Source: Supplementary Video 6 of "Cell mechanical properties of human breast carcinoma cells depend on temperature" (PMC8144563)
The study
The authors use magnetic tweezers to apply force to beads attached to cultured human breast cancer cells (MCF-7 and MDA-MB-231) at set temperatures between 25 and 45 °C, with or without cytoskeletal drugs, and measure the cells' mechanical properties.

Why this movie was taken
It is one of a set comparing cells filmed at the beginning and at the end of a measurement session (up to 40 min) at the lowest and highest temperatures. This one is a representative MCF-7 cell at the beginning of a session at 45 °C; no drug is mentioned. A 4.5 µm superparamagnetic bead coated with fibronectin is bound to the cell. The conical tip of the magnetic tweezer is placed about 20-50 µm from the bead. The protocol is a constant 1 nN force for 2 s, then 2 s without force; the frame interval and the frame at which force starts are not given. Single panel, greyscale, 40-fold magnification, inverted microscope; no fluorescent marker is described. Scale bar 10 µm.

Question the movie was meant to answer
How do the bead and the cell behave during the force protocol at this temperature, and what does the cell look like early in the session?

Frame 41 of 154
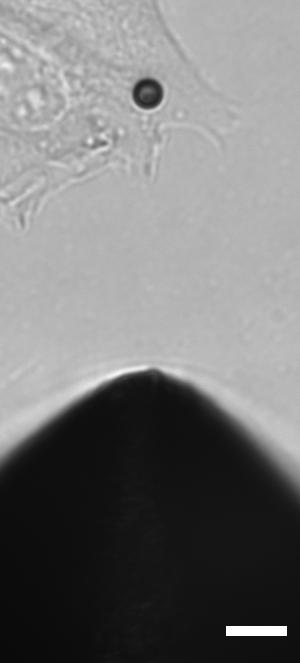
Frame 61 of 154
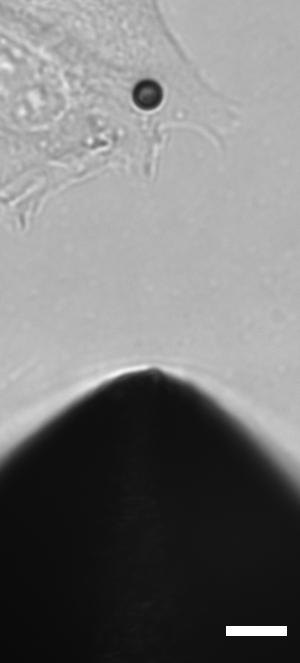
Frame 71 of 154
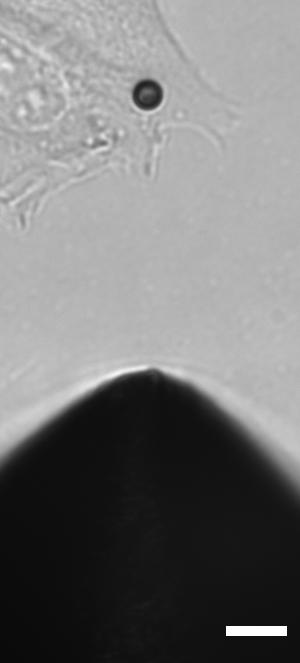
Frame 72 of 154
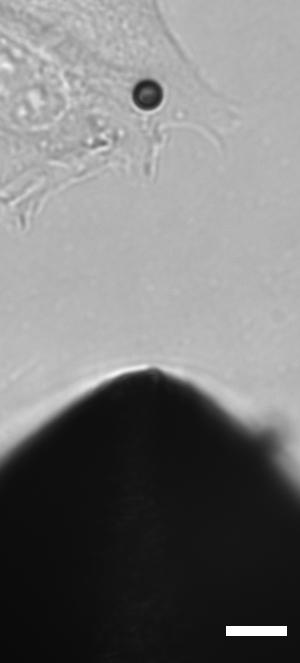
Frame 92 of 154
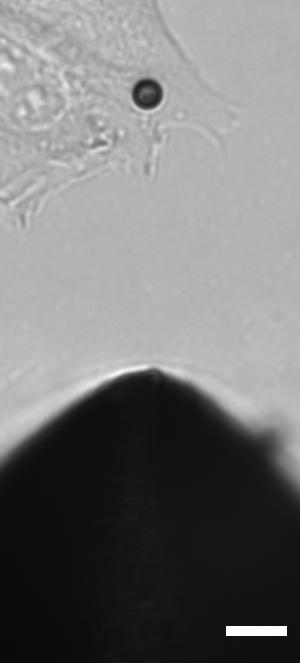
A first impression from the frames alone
Most of the unrecovered stretch may be delayed recovery of a linear power-law material, not bond rearrangement. The summary reads the 0.12 µm residue as lasting deformation. The creep fit alone (0.31 µm at 1 s, exponent 0.36, inferred 43 ms per frame) gives another reading. Linear superposition of an equal and opposite force step at frame 85 predicts remaining displacements of about 0.21, 0.14 and 0.11 µm at frames 92, 112 and 132. The bead was measured at about 0.22, 0.15 and 0.12 µm. The similar on and off steps (0.08 and 0.09 µm) also fit. So up to about 2 s after release this linkage behaves almost as if the pull had not changed it: no clear reinforcement, softening or plastic slip is needed along the pull axis, even at 45 °C. This contradicts part of my own earlier interpretation.

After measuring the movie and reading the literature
Most leftover bead stretch is predicted delayed recovery
In this one cell, most of the stretch left two seconds after a magnetic pull is what a slowly recovering material should still show, but whether a small lasting part remains is undecided, and three of five other cells filmed kept clearly more than predicted.

When a bead on a cell is pulled and let go, it does not come straight back. The leftover can mean that links in the cell slid or broke, or that a soft glassy material needs about as long to forget a pull as the pull lasted. For a linear power-law material the second reading has no free parameter: recovery is the creep curve minus the same curve delayed by the pulse.

The decisive tests, longer recovery, a second pulse and other forces on the same bead, are not in these movies. What can be tested is whether creep alone predicts the recovery.

In this one bead it largely does. The reader's numbers hold: leftovers of 0.22, 0.15 and 0.125 µm at frames 92, 112 and 132 against predictions of 0.21, 0.14 and 0.11 µm. Superposition gives 78% of the leftover in the last frames, and the tip did not move.

The stronger claim, that no lasting change is needed, is not established. The raw recovery flattens too early, and a fit with a lasting 0.044 µm is strongly preferred. Removing the bead's slow pre-force drift makes the excess vanish, but another choice of baseline window moves the answer from +0.016 to -0.020 µm. Cell features around the bead drifted the other way, if at all, which argues against that correction. Sideways, the bead shifted 0.05 µm during the pull and stayed there.

The other movies count against a general rule. In raw traces 6 of 6 beads end above the prediction at 2 s. After drift correction, Videos 1, 2 and 8 (3 of 5) keep 0.14, 0.05 and 0.17 µm too much, Video 4 agrees, and Video 5 is too noisy to tell. Temperature does not sort them. The paper's averaged curves, read by eye, show the same: more than half predicted, with something left over.

The source paper plots recovery but fits only creep and claims nothing about plasticity. The same laboratory earlier wrote down superposition, noted partial recovery, and found MCF-7 stiffness unchanged over ten pulses (PMC7417586). Another group fitted superposition plus a plastic term to bead recovery and found that term non-negligible and of either sign (PMC11935143).

So the finding is a sound caution: incomplete recovery after 2 s is not by itself damage. Seen are bead positions and a numerical match in one cell. Cytoskeletal memory, bond rearrangement and residual magnetic force remain untested causes.

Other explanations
1. A small added lasting deformation, about 0.04 µm (37% of the residue): preferred in the raw trace and clearly larger in 3 of 5 other beads; about 50% that some is present here. Bond rearrangement as its cause is untested. 2. Slow drift toward the tip making the excess: about 35%. The bead's own baseline drifted that way, but the surrounding cell did not: at the end the features left of and above the bead and the nucleus lay 0.009-0.030 µm AWAY from the tip, and the lower left margin 0.159 µm away; referring the bead to these would enlarge the excess. 3. Remanent force from the tip, about 6% of 1 nN, would mimic the recovered fraction of 0.94: no field record, about 15%. 4. Linear but not single power-law (exponential plus dashpot, BIC -1465): about 15%. 5. Tracking or stage artefact: tip static, three centroid weightings agree; a binary threshold raises the excess by about 0.02 µm; <5%. Rivals 1-4 overlap.

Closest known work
PMC7417586 (opened): same laboratory, instrument, bead size, 1 nN 2 s on/off pulse and cell lines. Writes power-law superposition as Eq. 1; applies it to recovery of collagen gels, which was incomplete; states cells 'recovered only partially' and so seem altered, yet MCF-7 and MDA-MB-231 stiffness and exponent did not change over ten pulses. It also reports about two-fold stiffening from 1 to 5 nN, which goes against linearity at higher force. Differs: the passages read show no superposition fit of recovery in cells. PMC11935143 (opened): fits bead creep and recovery on adherent cells with linear superposition plus a plastic term; plasticity non-negligible, of either sign. Differs: acoustic force, polystyrene beads. Bonakdar 2016 Nat Mater is cited by PMC7417586 but was not found or opened. Left as new: only the numbers for these beads, including one at 45 °C.

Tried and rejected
Frame-rate uncertainty: prediction depends only on time in pulse lengths. Sub-frame onset and release (0-0.75 frame): exponent 0.33-0.36, late excess 0.019-0.032 µm. Splices: none; the frame 72 jump is a dark object at the tip's right flank, with no step in the bead trace. Temperature sorting linear from non-linear beads: rejected, Video 8 (45 °C) fails and Video 4 (25 °C) does not. Drift correction as a firm rescue of strict linearity: rejected after six baseline windows and local cell references.

